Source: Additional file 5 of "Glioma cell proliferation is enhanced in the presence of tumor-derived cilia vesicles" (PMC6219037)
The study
The authors made patient-derived human glioblastoma cell lines that stably carry a fluorescent cilium marker, filmed the cilia in living, proliferating cultures, and studied how cilia relate to tumour cell growth.

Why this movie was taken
It is one of a set of long time-lapse recordings describing cilia in different clones. The cells are clone C6 of the L0 line (from a 43-year-old male patient), with no drug treatment mentioned. They carry full-length mouse Arl13b fused to GFP, inserted by piggyBac transgenesis. Arl13b is a small membrane-bound GTPase found in primary cilia, so green signal marks the cilium; the clones overexpress Arl13b, and many of their cilia are longer than normal. No nuclear dye is mentioned for this movie. Single panel, epifluorescence on adherent cells at 37 °C with a 40× air objective, one image every 10 min over 20 h, 2.5 s exposure. Scale bar 5 µm.

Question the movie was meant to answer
How do the shape, length and position of a GFP-labelled primary cilium behave over time in a living glioblastoma cell?

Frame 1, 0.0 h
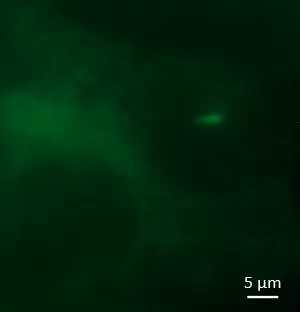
A patient-derived glioblastoma cell carries a single primary cilium here, an antenna of microtubules that grows from the mother centriole and is sheathed in its own specialised membrane. Arl13b, a lipid-anchored GTPase, concentrates in that membrane, where in other cells it helps maintain ciliary structure and the trafficking of signalling proteins such as those of the Hedgehog pathway. The fused GFP therefore reports ciliary membrane, not the microtubule core or the basal body. Length normally reflects a balance between assembly and disassembly at the tip, served by intraflagellar transport, and cycling cells usually resorb or shed the cilium before division. Filming for 20 h asks how stable the organelle is in proliferating tumour cells, with the caveat that excess Arl13b itself tends to lengthen cilia.

At the start the cell is ciliated: Arl13b-GFP is concentrated in one short rod about 4–5 µm long, an unexceptional length for a clone known for long cilia, though any tilt out of the focal plane would shorten it. One end is brighter, but without a basal body marker I cannot call it base or tip. The broad haze beside it is probably overexpressed Arl13b-GFP in the body of a neighbouring cell, out of focus; the cilium's own cell body is barely visible.

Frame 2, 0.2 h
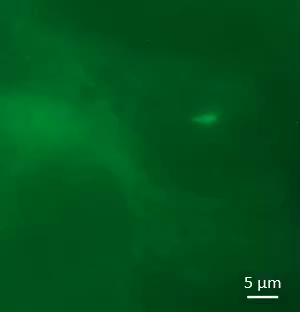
The cell keeps its cilium over these first ten minutes, with no sign of growth, resorption or shedding. Arl13b-GFP still fills one short rod lying along nearly the same axis, now about 4 µm long. It is shorter by roughly half a micrometre at most, which is within what blur, a slight tilt or the raised background could produce, so I would not read it as disassembly. The rod has also shifted by a micrometre or less toward the neighbouring cell. The ciliary membrane probably moved passively, by bending or being carried with its anchoring centriole as the cell body crept, since primary cilia generally lack the motility machinery for a regular beat.

The signal rose across the whole field, including apparently empty areas, so it reflects illumination or display scaling rather than ten minutes of new Arl13b synthesis. The bright end is still the same one, consistent with a lasting asymmetry or a fixed tilt.

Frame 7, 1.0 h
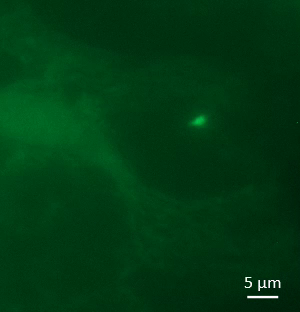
The cell keeps its cilium through the first hour, and the antenna swings on its anchorage rather than disassembling. The Arl13b-GFP rod turns by nearly 30° in the first 40 minutes, then eases back by about 10°. Its thin end moves less than its bright end, so it probably pivots nearer the thin end, though that alone does not identify the base. Bending, cell creep or slow turning of the anchoring centriole could all do this.

The rod now looks about 3–3.5 µm long, but its length varied between frames, and foreshortening as it tilts explains this as well as tip disassembly. Its sharper, brighter signal probably reflects better focus rather than new Arl13b.

A dim band now outlines a rounded dark area that the cilium overlies. This may be a nucleus excluding Arl13b-GFP, ringed by cytoplasm, so the haze I assigned to a neighbour could be the cilium's own cell; without a nuclear dye, a gap between cells remains possible. The edge of the haze has drawn back by about 5 µm since 0.2 h, whereas the cilium followed by only 1–2 µm, so the two are at most loosely coupled.

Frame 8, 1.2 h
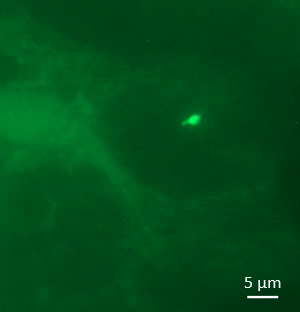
The cilium persists with its length and angle essentially unchanged at about 3.5 µm, which argues against resorption starting here. Sharper focus now resolves its Arl13b-GFP membrane into a compact bulb about 2 µm across and a thin stalk. The bulb probably did not form in these ten minutes, since the same end was already brighter. A swollen tip holding extra membrane and trafficking cargo could look like this, and in other cells such bulges can precede shedding of tip vesicles, but nothing has separated here. Alternatively, part of the cilium tilts along the optical axis, so its membrane stacks up in projection.

The whole antenna shifts nearly 1 µm toward the hazy cell body, and the nearby edge of that haze moves by a similar amount. Cell creep or stage drift therefore explains the movement better than ciliary bending. The background rises too, so I would not infer new Arl13b delivery.

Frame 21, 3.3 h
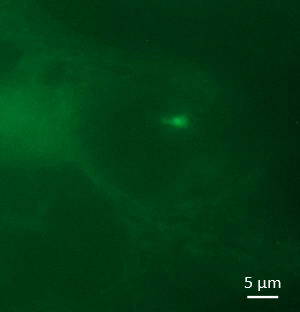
The cell keeps its cilium for another two hours while the antenna swings both ways on its anchorage. It turns about 20° by 1.5 h and about 45° by 1.7 h, swings most of the way back by 2.0 h and out again by 2.3 h, then turns back roughly 60° by 3.0 h. Such irregular reversals over tens of minutes fit passive reorientation, through cell creep or a turning centriole, better than a motile beat. On the last return swing the thin end moves at least as far as the bulb, which weakens my earlier guess that the pivot lies near the thin end.

The Arl13b-rich bulb and stalk persist through these turns, favouring a real membrane swelling over chance stacking of a tilted segment, though neither is proven. Nothing visibly detaches. The cilium moves about 2 µm between 1.8 and 2.3 h, and the dark oval's border shifts by the same amount in the same direction, so it probably belongs to that cell, although stage drift could contribute.

At about 4 µm it shows no clear growth or resorption; the late dimming comes with blur and a darker background, so probably not Arl13b loss.

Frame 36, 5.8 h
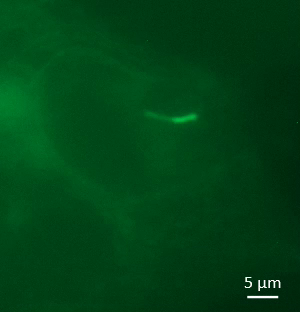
The cilium opens out from a compact, folded form into a long, gently curved antenna of about 8–9 µm. Its apparent length stays near 4–5 µm until 4.2 h. By 4.7 h the supposed bulb resolves into irregular loops of Arl13b-rich membrane, and by 5.0 h these have become a nearly straight bright segment. Gaining roughly 3 µm in 20 minutes is much faster than typical ciliary assembly, so the axoneme probably uncoiled or tilted into the focal plane. Slow growth hidden in the loops remains possible.

My earlier preference for a membrane swelling therefore looks wrong. The cilium now has a dim half and a bright half that meet abruptly. The bright half carries roughly three to four times the Arl13b signal per length, more than the doubling expected if it simply lay folded back once, so an Arl13b-enriched membrane zone is the likelier reading. The bright half flexes one way, then the other, between 5.3 and 5.8 h.

The probable nucleus's border shifts 5–6 µm between 4.2 and 5.3 h. The dim end of the cilium travels about 4 µm the same way while the bright end stays almost in place, so the antenna is probably drawn out between them. This suggests that the dim end is the base, moving with the cell body, and the bright end a tip lagging behind or held.

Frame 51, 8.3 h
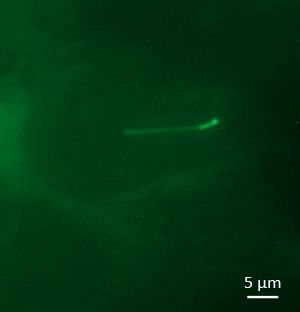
The cilium extends into a far longer antenna, from about 8.5 to 15 µm, matching the long cilia of this clone. It reaches about 11 µm by 6.3 h, 13 µm by 7.0 h and 15 µm by 7.5 h, then roughly holds. Nearly all the gain is in the dim stretch (about 4.5 to 12 µm); the Arl13b-rich segment stays 4–5 µm until 7.5 h, then shortens to about 3 µm. Simple unfolding of that segment should have shortened it as the dim part grew, so my doubled-back explanation weakens. Axonemal growth, flattening into the focal plane, or both probably contribute; 2–3 µm in half an hour seems fast for growth alone.

The dim end shifts with the probable nucleus's border while the Arl13b-rich end advances the opposite way, suggesting an anchored base and a free tip. From 6.7 h a bright bead caps that presumed tip, perhaps accumulated membrane or cargo, but it stays attached. The cilium shows no net resorption.

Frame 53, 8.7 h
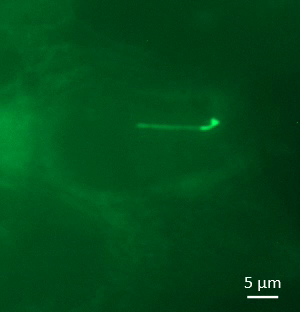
The cilium is probably being compressed from its dim end, since it buckles as that end moves toward an almost stationary Arl13b-rich tip. The dim end advances about 2 µm in 20 minutes, in the same direction as the nearby border of the probable nucleus, which shifts roughly 3-4 µm. This supports the dim end being the base, carried by the cell body, while the tip is perhaps held by contact with the substrate or another cell; without a basal body marker the reverse polarity remains possible.

At 8.5 h the shaft has a shallow mid-length kink. By 8.7 h it is straight again, but the Arl13b-rich segment bends more sharply and its bead has become a wedge, as if slack were taken up at the tip. The end-to-end span falls from about 15 to 13 µm. Bending and tilt explain at least part of this, so resorption is not established. The tip shape could reflect folded membrane or a bulge, but nothing has detached.

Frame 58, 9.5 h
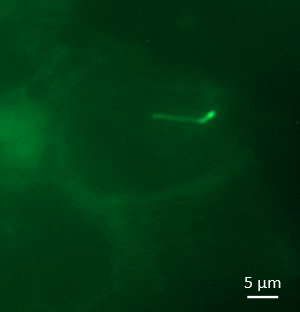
The cilium loses about 3 µm of visible length, and the loss comes from the dim, presumed basal stretch. That stretch falls from about 10 to under 8 µm, while the Arl13b-rich segment stays near 3 µm with its tip nearly fixed. The total drops from 13 to 10 µm between 8.7 and 9.0 h, then plateaus at 9-10 µm.

As before, the dim end and the nearby border of the probable nucleus advance together toward the tip. The shaft stays fairly straight, however, so the compression I proposed cannot have put all the slack into in-plane bends. More probably the basal part tilts along the optical axis or slips behind a membrane fold as the cell body moves. Disassembly at the tip could contribute, but 3 µm in 20 minutes is fast for it, and the plateau argues against sustained resorption.

The shaft swings slightly both ways about the boundary with the Arl13b-rich segment, suggesting a flexible hinge there. Nothing detaches, and the intact dark oval gives no sign of mitosis.

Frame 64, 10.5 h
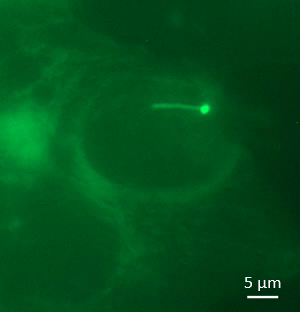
The cilium gathers its Arl13b-rich distal segment into a compact ball while the dim shaft keeps its length. Between 9.5 and 9.8 h the bent segment, about 3 µm long, shortens through a wedge into a round knob roughly 1.5 µm across, which persists to 10.5 h. The shaft stays near 8 µm, so the whole cilium ends at about 9 µm. Loss confined to one end within 20 minutes is more likely rearrangement than disassembly: the segment's membrane may round up into a terminal bulge, or the segment may fold or tilt along the optical axis. A compact bulb opened into loops near 5 h, which is the precedent for folding. In other recordings of this clone, however, such a round Arl13b-rich knob caps the free tip before tip excision, so a true tip bulge is at least as likely. Nothing detaches here.

The probable nucleus's far border moves about 3 µm toward the tip as its outline sharpens, yet the dim end hardly advances that way. This weakens my idea that the cell body carries that end, though refocusing may contribute to the border's apparent shift. The oval remains intact, with no sign of mitosis.

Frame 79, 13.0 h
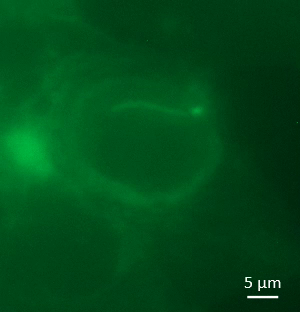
The cilium lengthens again, from about 9 to nearly 15 µm, almost regaining its earlier maximum. It gains only about 1 µm by 11.7 h while its shaft bows into an arch, then roughly 4–5 µm by 13.0 h as the arch relaxes into a shallow S. About 3–4 µm per hour, sustained, is slower than the earlier jumps and could include real axonemal growth, though flattening into the focal plane remains possible.

The Arl13b-rich knob persists throughout, so unfolding it probably supplies little of the gain; its late dimming accompanies blur. The knob shifts only 1–2 µm, whereas the dim end travels over 6 µm away from it. The dark oval's border beyond the knob retreats by about 4–5 µm the same way, but its opposite border hardly moves, so the oval is not simply carrying the dim end.

The dim end could therefore be a free, extending tip, but in other recordings of this clone a knob like this caps the free tip, with the base at the plain end of the shaft. I still favour the dim end as the base, perhaps shifting with the cell cortex. The oval stays intact.

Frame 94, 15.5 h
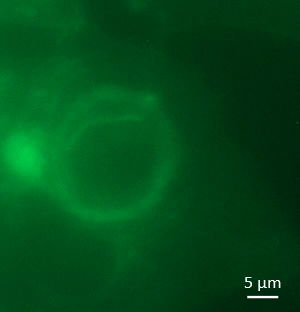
The cilium probably excises its Arl13b-rich tip: the knob and shaft come apart in view. A gap of about 3 µm is already open at 13.3 h, is still present when both sides are sharp at 13.5 h, and reaches about 6 µm by 14.3 h, so blur alone cannot explain it. Other recordings of this clone show the same sequence, in which a knob-capped cilium parts from its knob, so shedding of a swollen tip is the best reading. It makes the knob the former tip and the opposite end of the shaft the base. A dim or out-of-plane connection remains possible.

The knob does not drift free: it travels about 7 µm with the dark oval's border, suggesting that it stays stuck to the cell surface. By 15.5 h the gap is back to roughly 3–4 µm, because cell and shaft move past it rather than because they rejoin.

The shaft keeps about 11–13 µm and bends along the oval, so sustained resorption has not followed. The oval narrows and rounds, perhaps as the cell contracts; this alone does not show mitotic entry.

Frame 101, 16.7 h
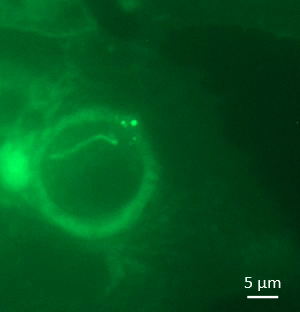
The presumed shed tip breaks up into a cluster of small Arl13b-rich bodies. It is one blurred spot at 16.0 h, at least three puncta by 16.2 h, and by 16.7 h separate spots spread over about 3 µm. Sharper focus explains some of this, but their changing arrangement suggests that they also move apart. Fragmenting ciliary membrane fits well, since in another recording of this clone a released ciliary segment falls apart into similar vesicles. Endosomes, which in other cells gather near the ciliary base, are a weaker alternative because these puncta appear where the separated knob was.

The cilium keeps about 11–13 µm, so losing its tip has still not triggered resorption. Its end nearest the puncta bends from 16.3 h into a hook, perhaps under local pushing. Cilium, puncta and ring shift together by several micrometres, more than the neighbouring cell, supporting shared ownership. The dark oval becomes nearly circular, consistent with cell rounding, but mitotic entry is unproven.

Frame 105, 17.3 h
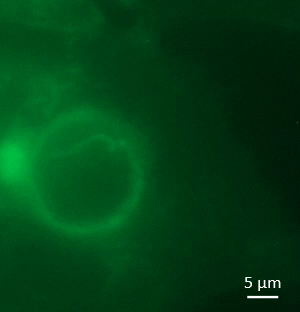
The Arl13b-rich bodies stop spreading, and one comes close to the cilium. Several separate spots at 16.8 h give way to one prominent spot at 17.0 h, about 3–4 µm from the hooked end. By 17.2 h one spot sits roughly 1 µm away, and it stays there, dimmer, at 17.3 h. If this is the same body it travelled 2–3 µm in ten minutes, easily within reach of passive carriage along the moving cell surface or of motor transport. A different, previously faint body sharpening there is equally possible. Fusion is not shown, since others may simply have left focus.

This reversal corrects the one-way dispersal I implied. A shed fragment lying against the cell and brushing the shortened tip is the simplest reading; a mobile endosome cannot be excluded.

The hook deepens until its end points almost across the shaft, perhaps bent by the moving cell surface. The shaft remains traceable for about 11–12 µm. Its far end and then the whole cell dim as focus softens, so neither resorption nor Arl13b loss is established. The oval stays round and intact, with no visible division.

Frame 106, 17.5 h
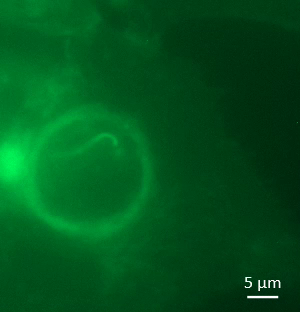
The cilium keeps its length while its hook relaxes from a sharp fold into a smooth curve, as expected of a flexible axoneme whose local load has eased. Its Arl13b-GFP shaft still traces about 11-12 µm, and its return to sharpness confirms that the previous dimming was focus rather than resorption or Arl13b loss.

The spot beside the hooked end is no longer there. A fainter, diffuse patch now lies 1-2 µm beyond the end, roughly in line with it, and another faint spot lies near the ring. The patch could be the same body after a short move, or an out-of-focus continuation of the cilium, so I would not call it either shed membrane or an endosome.

The dark circle widens by 1-2 µm, mainly on the side away from the bright neighbouring body, and is now about 18 µm across. That is large for a nucleus, so the ring may instead be the edge of a rounding cell, which would revise my nuclear reading. No division is visible.

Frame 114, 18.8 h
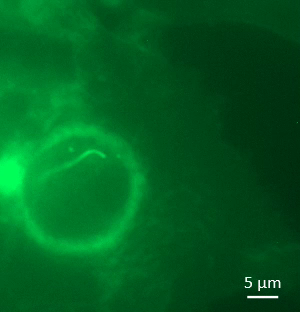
The cilium stays at about 12 µm while its hooked end gradually opens, so this is relaxation of a flexible axoneme rather than growth or resorption. The end points almost across the shaft until about 18.3 h, then swings outward into a shallow bend by 18.7 h. Cilium and ring move together by about 3 µm, further supporting one cell carrying both.

Small Arl13b-rich bodies keep changing around the opened end. The end looks beaded at 17.7 h, a bright spot sits inside the hook at 18.3 h but is gone by 18.5 h, and one lies across the shaft at 18.8 h. Another is traceable beside the ring throughout, shifting several micrometres in broadly the same direction as the cell, as a membrane fragment stuck to the cell surface or a vesicle inside it would. Whether the other bodies are the same ones is unclear, and focus contributes; they could be loose remnants of the shed tip or mobile endosomes, and their motion alone does not decide.

The ring flattens briefly on one side, then rounds again at 17–18 µm inside. Two hours of roundness without division, still ciliated, weakens my suggestion of mitotic rounding.

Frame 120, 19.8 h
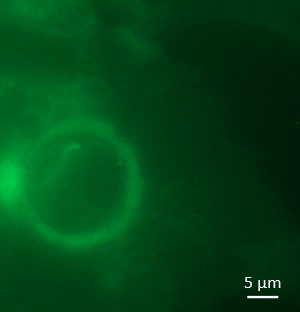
The cilium ends the recording still present but visibly shorter, with its hooked end drawn back toward the dim end. The Arl13b-GFP shaft falls from about 12 µm to 8-9 µm by 19.5 h, then holds. The hooked end travels roughly 4 µm while the ring shifts only about 1 µm, so carriage by the cell cannot explain it all. The shaft also steepens and both ends blur, so tilt along the optical axis or sliding of its anchorage probably contributes; partial resorption remains possible, but the plateau does not yet show sustained disassembly.

A small Arl13b-rich body appears far from the cilium at 19.0 h and changes position until 19.5 h, and one lies near the ring from 19.7 h. Such wandering fits vesicles better than debris tethered to the cilium, though identity between frames is uncertain. Bodies crossing the dark circle show only that they lie over, under or within it; a large vacuole is another possibility besides nucleus or rounded cell. No division occurs.

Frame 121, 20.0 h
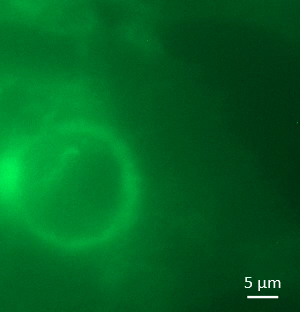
The cell ends the 20 h still ciliated, with no visible change in the antenna over the last interval. The Arl13b-GFP shaft remains about 8 µm long with its bent end intact, so the plateau after the recent shortening holds and argues against ongoing rapid resorption. Cilium and ring shift the same way by less than 1 µm, consistent with one cell carrying both or with stage drift. The small body near the ring is no longer visible, and a very faint spot lies about 2 µm beyond the bent end. Softer focus and a higher background prevent me from calling this transport or a change in Arl13b.

Across the movie, the cilium behaves as a persistent, flexible organelle whose apparent length varied between roughly 3.5 and 16 µm, probably through folding and tilt as well as any real growth or loss. It probably shed its Arl13b-rich tip at about 13.3 h and survived the loss as a long shaft. The nature of the ring remains unresolved, and no division was seen.

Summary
A glioblastoma cell keeps one primary cilium for 20 h, its Arl13b-GFP marking the ciliary membrane. From 0 to 4.2 h the cilium is compact, about 3–5 µm long, and swings irregularly, as expected of passive reorientation rather than a motile beat. It opens to 8–9 µm by 5.8 h, the first gain too fast for typical assembly, so uncoiling or tilt probably contributed. From about 4 to 9 h its dim end moves with the cell body while the Arl13b-rich end shifts less or the opposite way: the cilium is drawn out to about 15–16 µm by 7.5 h, then buckles and shortens. By 10.5 h it is about 9 µm long and its Arl13b-rich segment has become a knob; it then lengthens to nearly 15 µm by 13.0 h. The knob parts from the shaft at about 13.3 h, probably as an excised tip, and the gap reaches 6 µm by 14.3 h. The knob breaks into several small bodies from 16.2 h, while the shaft stays near 11–13 µm until about 19.0 h. Its knob-facing end hooks, then opens. The shaft is 8–9 µm by 19.5 h and about 8 µm at 20.0 h. The surrounding dark oval becomes round, but no division is seen.

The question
The movie answers this partly. In this cell the cilium persists, bends, swings and moves several micrometres, its visible length ranges from about 3 to 16 µm, and it survives the probable loss of its tip. The compact form at 3.3 h, the straight shaft with knob at 10.5 h, the separated knob at 14.3 h, the hooked shaft at 17.3 h and the short bent shaft at 20.0 h show the range of shapes. True length is less certain: in a single focal plane, folding, tilt and blur mimic growth or resorption. Position relative to the cell is also unclear without basal body, nuclear or cell-surface markers. One cell overexpressing Arl13b cannot show what is typical, and without a division the movie cannot link ciliary behaviour to the cell cycle.

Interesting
1. Arl13b-GFP is unevenly distributed, with a bright segment meeting a dimmer shaft from about 5 h. The segment has roughly three to four times the signal per length, more than one simple fold would give, and later rounds into the knob. An enriched distal membrane domain that swells is my preferred reading, with moderate confidence. Super-resolution or correlative electron microscopy, with a second membrane marker and acetylated tubulin, would test it.

2. The knob separates from the shaft (13.3 h) and then appears as several bodies (16.2–16.8 h). Other recordings of this clone show knob-capped cilia losing their tips and a released segment falling into vesicles, so tip excision is likely; unlike one of those cilia, this shaft does not promptly retract. Release of vesicles from glioma cilium tips has been reported as a possible growth signal (PMC6391589), but this movie does not test that, and the knob stays beside the cell rather than floating away. Fast volumetric imaging with centrin, Rab11 and an axoneme marker would confirm polarity and scission; blocking actin polymerisation, which impairs release of ciliary vesicles in other cells (PMC9438925), would test mechanism.

3. The dark oval, about 25 µm long at 10.5 h, becomes a circle about 17–18 µm wide, while the cell stays ciliated and undivided. The earlier oval exceeds the nuclei seen in a dye-labelled recording of this cell line, at most about 18 µm long, so a contracting cell outline is somewhat likelier than a nucleus; a vacuole remains possible. DNA, plasma membrane and lysosomal dyes with a cell-cycle reporter would decide.

